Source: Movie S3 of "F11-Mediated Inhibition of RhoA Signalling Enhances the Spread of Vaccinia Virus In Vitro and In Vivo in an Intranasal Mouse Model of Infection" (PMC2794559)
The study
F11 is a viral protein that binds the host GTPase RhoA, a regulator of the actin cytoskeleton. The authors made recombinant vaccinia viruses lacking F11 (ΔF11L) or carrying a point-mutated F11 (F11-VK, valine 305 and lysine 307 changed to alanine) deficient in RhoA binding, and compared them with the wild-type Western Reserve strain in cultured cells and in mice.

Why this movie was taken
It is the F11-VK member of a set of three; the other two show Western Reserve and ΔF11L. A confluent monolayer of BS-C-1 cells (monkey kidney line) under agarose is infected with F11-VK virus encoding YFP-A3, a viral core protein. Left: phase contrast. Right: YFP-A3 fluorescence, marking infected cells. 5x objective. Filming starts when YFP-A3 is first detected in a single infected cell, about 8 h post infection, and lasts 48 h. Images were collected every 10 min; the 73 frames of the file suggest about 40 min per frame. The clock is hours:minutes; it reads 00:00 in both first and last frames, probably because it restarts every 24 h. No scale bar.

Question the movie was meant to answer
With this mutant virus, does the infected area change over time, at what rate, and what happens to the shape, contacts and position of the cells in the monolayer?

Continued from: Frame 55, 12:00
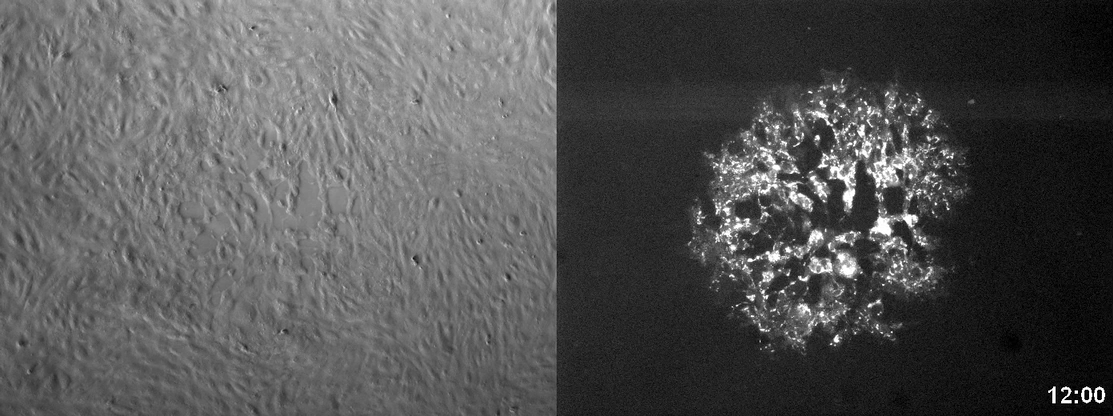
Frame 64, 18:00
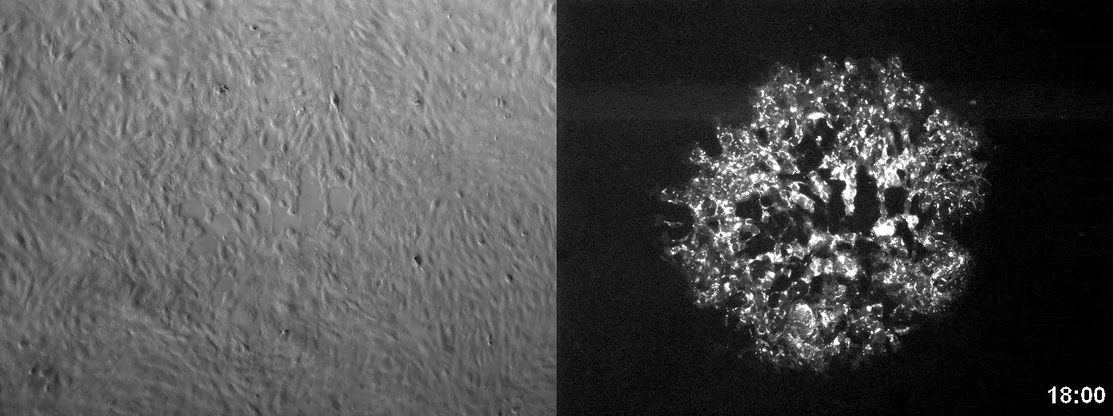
Infection keeps travelling from cell to adjoining cell, at much the same pace: the front gains roughly half to one cell length in these six hours and the YFP-A3 area grows by about a third. Spread is fastest on the flank of the side cluster, where an outlying spot at 13:59 is joined by 16:00 by branched, beaded label around dark ovals, probably neighbours reaching late expression. The indentation at the lower margin partly fills in, but the notch on the opposite flank, beside the original chain, persists, so local transfer remains uneven.

The bright, rounded cell below the main gap dims by about a sixth after 16:40 and looks more patchy, while the brightest body nearby gains label. It may be flattening, releasing virus or degenerating; bleaching alone would probably not be so selective.

The central gaps and the bright bodies around them hold position, so contact loss stays local and infected cells do not migrate outward in bulk. Outside the focus, the monolayer remains packed, consistent with F11-VK failing to drive wide loosening of the sheet, though that needs the wild-type movie for comparison.

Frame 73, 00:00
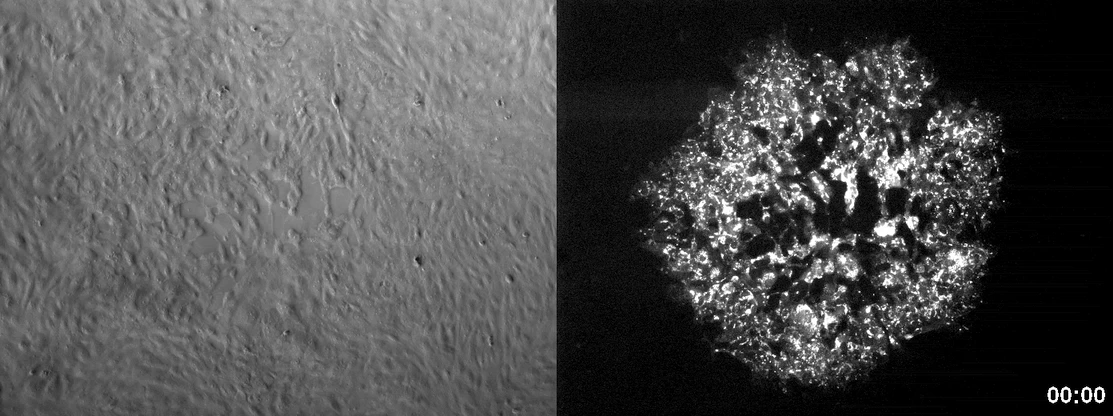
After 48 hours, the infection is still passing from cell to adjoining cell: the front gains roughly half to one cell length on most sides in these last six hours and the YFP-A3 area grows by about a quarter. Faint, fairly even label rims the two apical lobes, with denser puncta and curved clusters behind it, consistent with edge cells beginning to make A3 before packing it. The lobes advance while the clefts between them lag, so transfer remains uneven. A cluster on the lower side flank brightens steadily, probably as virions accumulate there.

The older centre barely changes. Its gaps keep their outlines, and the bright cells and strands around them stay in place, arguing against outward migration as the main route of spread.

Across the movie, F11-VK therefore permits steady local spread and limited contact loss, but no central clearing, and the surrounding sheet stays packed. Weak RhoA inhibition would explain this, though the companion movies must test it.

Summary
Vaccinia replicates in the cytoplasm, packages YFP-A3 into cores and passes virions to adjoining cells. Each newly labelled neighbour therefore reports transfer that happened hours earlier. One labelled BS-C-1 cell (00:00) had become a small multicellular focus by 10:00. Its diameter then rose about 1.5-fold by 15:19, 2.6-fold by 27:19 (clock 03:19) and 4-fold by 48 h. At the edge, haze or scattered puncta came first, then curved clusters around probable nuclei, as expected for neighbours entering late expression and assembling virions. Bright older cells largely held their places, so transfer between cells explains growth better than migration. One exception was a cell that crossed the central gap by about a cell length between 08:40 and 15:19, inward.

Behind the front, a gap opened beside the first infected cell from about 03:20. Neighbours spread partly back into it, a second gap opened next to it, and the two merged when the last strand between them gave way at about 15:19 to 16:00. More gaps followed on both flanks, and the main one joined a neighbour at about 32:40. Infected cells were drawn into strands between them, but the focus never became a clearing, and the surrounding sheet stayed packed.

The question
The infected area clearly grows. Its radius advances nearly steadily, by about one cell length every five hours until about 25 h and every six to seven hours afterwards, a slowing of roughly a quarter. There is no scale bar, so this is a relative rate, and label lags entry. Cells lose contacts locally from the first hours, with strands around small gaps, limited movement and no mass rounding.

The companion movies, taken as having the same magnification, give the comparison. From 10:00 to about 27 h, the Western Reserve front advances about 1.6 times faster than F11-VK, while ΔF11L keeps nearly the same pace as F11-VK. At 24:40 smooth, cell-free space makes up about 15% of the Western Reserve focus, 3 to 5% with F11-VK and 1 to 2% with ΔF11L, which keeps only a small central hole. Loss of RhoA binding therefore goes with slower spread and much less clearing, but F11-VK still loosens cells slightly more than ΔF11L. One focus per virus cannot exclude variation. In HeLa cells F11-VK still binds RhoD and drives early RhoC- and ROCK-dependent contraction [PMC5425256], so this retained activity, or residual RhoA binding, could explain the difference; neither is measured here.

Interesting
1. The F11-VK front takes five to seven hours per cell length, close to the five to six hours Western Reserve needs to make new virions [PMC3709573]. Wild-type spread can outrun replication because virions are repelled onward from already infected cells [PMC3709573]. F11-VK may rely more on full replication cycles, perhaps because fewer virions leave each cell. Confidence is low, since cells are narrower than long and the rate per cell depends on direction. An early-promoter reporter beside YFP-A3, with tracked nuclei, would time each step.

2. Gaps cluster in the older centre, whereas much of the outer zone, including cells labelled for many hours, lacks obvious large gaps. Infection age, repeated infection or local tension may decide where contacts fail; the recoiling strand favours tension. I am fairly sure of the pattern, unsure of the cause. Higher-magnification imaging with a membrane or junction marker, plus ROCK inhibition, would test it.

3. The front becomes lobed, with clefts that lag (clear at 48 h). Cell alignment, contact geometry or less permissive cells could make transfer uneven. The shape is clear, but one focus cannot show a rule. Mapping many foci against cell orientation, or using patterned monolayers, would test this.

